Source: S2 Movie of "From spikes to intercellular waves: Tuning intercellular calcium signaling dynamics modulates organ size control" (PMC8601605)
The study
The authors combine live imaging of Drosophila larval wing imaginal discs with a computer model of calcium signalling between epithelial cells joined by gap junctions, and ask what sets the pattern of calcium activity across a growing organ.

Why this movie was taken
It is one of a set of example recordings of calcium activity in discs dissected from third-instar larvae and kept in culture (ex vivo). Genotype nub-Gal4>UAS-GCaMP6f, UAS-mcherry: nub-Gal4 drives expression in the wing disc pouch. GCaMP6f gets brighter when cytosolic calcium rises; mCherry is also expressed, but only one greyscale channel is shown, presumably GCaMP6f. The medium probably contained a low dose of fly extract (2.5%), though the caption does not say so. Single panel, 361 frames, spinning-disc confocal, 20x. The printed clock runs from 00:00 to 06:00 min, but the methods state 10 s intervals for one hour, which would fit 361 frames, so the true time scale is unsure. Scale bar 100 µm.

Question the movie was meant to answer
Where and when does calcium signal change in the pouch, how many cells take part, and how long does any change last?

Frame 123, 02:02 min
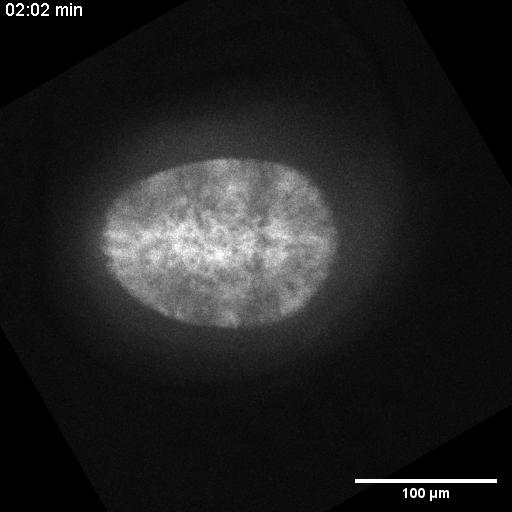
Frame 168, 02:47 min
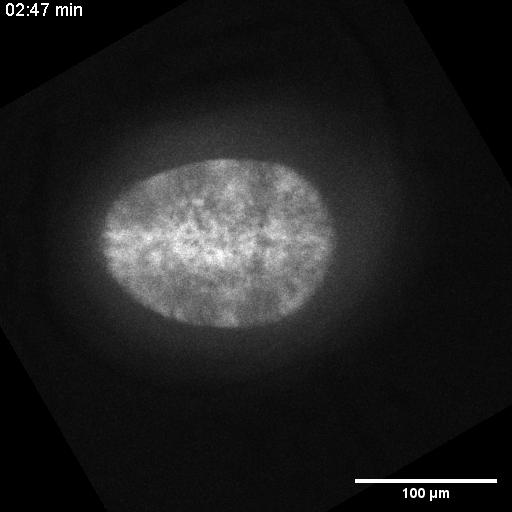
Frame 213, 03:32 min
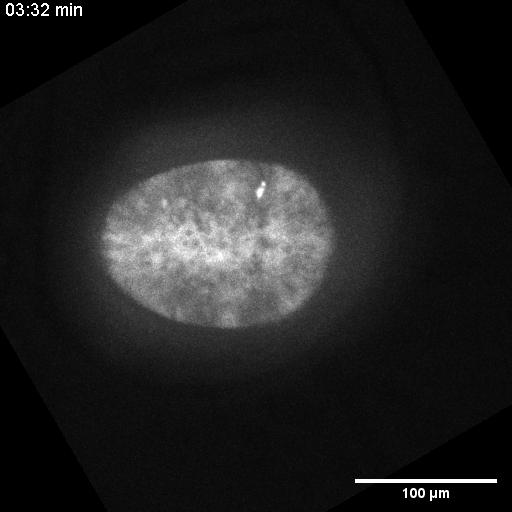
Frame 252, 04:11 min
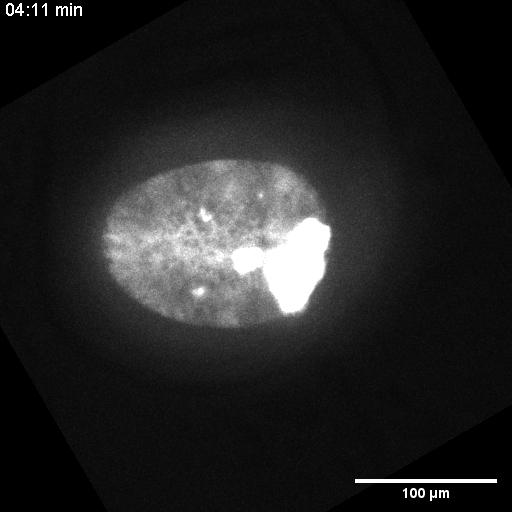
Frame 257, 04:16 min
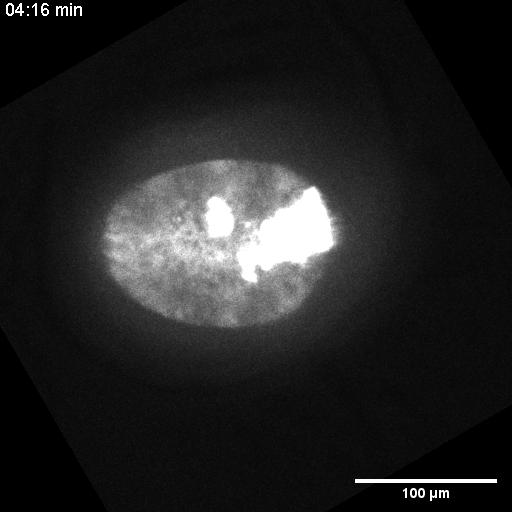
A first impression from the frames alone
Small spikes return to the same places, suggesting persistent initiator cells. Seen: small spikes sit within about 1 µm of each other at 05:49 and 06:00 on the pointed side of the pouch. Others sit within about 2-5 µm at 03:25, 05:18 and 05:49 nearer the margin, within about 3 µm at 02:13 and 04:58 in the central band, and within about 6 µm at 01:53, 03:46 and 05:06 on the blunt side. The notes recorded such repetition for the stripe cluster only. Inference: some cells or tiny groups may have lasting high IP3 production or sensitive stores, and so fire repeatedly without recruiting neighbours. These spikes are numerous, so chance coincidence must be tested, and cells are not resolved.

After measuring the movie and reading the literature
Some wing-disc cells flash calcium more than once
In fly wing discs kept in culture, a minority of the tiny calcium flashes come back to within two micrometres of an earlier flash more often than chance allows, but most do not, and whether it is the same cell, or why, is not shown.

First, what speaks against the finding. In this movie 109 of 115 small-spike sites fired once, and three-quarters of spikes have no earlier or later partner within 2 um. Two of the four named groups lie 2-6 um apart, where there is no excess over chance. Same-cell identity cannot be tested, because no membranes are visible, and the movie carries no readout of IP3 or calcium stores.

What is seen is narrower. The pouch produces brief, cell-sized calcium flashes between its large transients. After drift correction, 110 isolated flashes give 15 pairs within 2 um and at least ten frames apart, against about 6 when positions are jittered by 4-6 um, a null that keeps regional hot zones (p 0.0015-0.004). A second detector agrees. Aligning each close pair on its own surroundings changes distances by about 0.14 um and leaves 12 pairs within 1.5 um against about 4.6, although only one of four time-gap bins is significant alone. Recurring sites are not brighter at rest. Among the 42 strongest flashes the excess within 1 um disappears, while that within 2 um is marginal. Of the named pairs, 350/361 does coincide, but the first flash was the tail of a larger patch.

Recurrence repeats in two of three testable movies. In S1 it is much stronger: 35 of 227 sites and 32% of spikes against 9% by chance, at every time gap after local alignment. In S16 it is present but not beyond 150 frames. S14 was poorly registered, and the control discs were not opened.

The best reading is that a few cells, or very small groups, are more excitable than their neighbours and re-fire irregularly. Lasting initiator cells are compatible with this but not shown. Simulation S9 has 22 of 23 sites repeating near-regularly, far more than here, but S9 is a spike regime, and S10 Fig shows simulated regimes with few visible repeats, so this is no refutation of the model. Small-spike sites were not favoured as origins of large transients.

The paper assumes and simulates initiator cells; Figs 1, 2, 3 and 5 contain no recurrence measurement of real spikes. Waves were already known to restart near the same place. What is left as new is a modest count for small spikes, in one disc per condition.

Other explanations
1. Chance coincidence, about 5% for the whole-movie excess; it remains adequate for the named 2-6 um examples.
2. Regional hot zone or a group of 2-3 cells rather than one cell, about 15%: the 4 um jitter still leaves an excess, but cells are not resolved.
3. Detection bias from bright reporter cells, about 5%: not seen.
4. Tails or fragments of larger transients, about 5%: exclusion around large events and a 10-30 frame gap keep the effect; it does touch the 350 example.
5. Hot pixels, dirt or registration error, below 5%: spot size and local alignment argue against.
6. Permanent, regularly periodic initiators as in simulation S9: about 15%. S9 has 22 of 23 sites repeating at gaps of about 74-158 frames, unlike 6 of 115 here. This is not a refutation of the model: S9 is its spike regime, this movie is a transient one (matched S10 Movie not opened), and S10 Fig shows simulated regimes whose spikes mostly do not visibly repeat within 60 min.

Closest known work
Nearest opened: PMC5317010, Balaji 2017 (passages read): wing-disc waves in one disc 'often initiated near the same location', and the location varies between discs. Same: repeated origins in the same tissue. Differs: waves and sub-regions, not isolated small spikes. Left as new: a count and chance test for small-spike recurrence at <2 um.
PMC8601605 (source, opened): assumes and simulates fixed initiator cells; no site statistic found for real spikes.
PMC4980486, Restrepo 2016 (passages read): waves recur about every 13.9 min with a repeated spatial pattern; small dispersed bursts after InsP3R knockdown, no same-site statistic seen.
PMC4510484 (abstract opening only): rare single-cell calcium spikes in the fly embryo.
The same group's earlier wing-disc paper (reference 19) was not found by search and not read; it may report this.

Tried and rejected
Optical-flow registration of other movies gave 70-140 px artefacts; discarded and redone. A combined run returned nothing. Small-spike sites as origins of large transients at other times: within 2 um 9 vs 6.2 (p 0.16, >=100 um2), 4 vs 4.0 (p 0.59, >=200), 2 vs 2.3 (p 0.68, >=400): not supported, low power. Brightness bias: not found. My first reading that S1 repeats are only bunched in time was partly registration error and is withdrawn in that form. My contrast with 'the model' was narrowed to S9 after S10 Fig. About 7 um of the upper pouch was clipped in the first analysis; frames before 60 were not used.

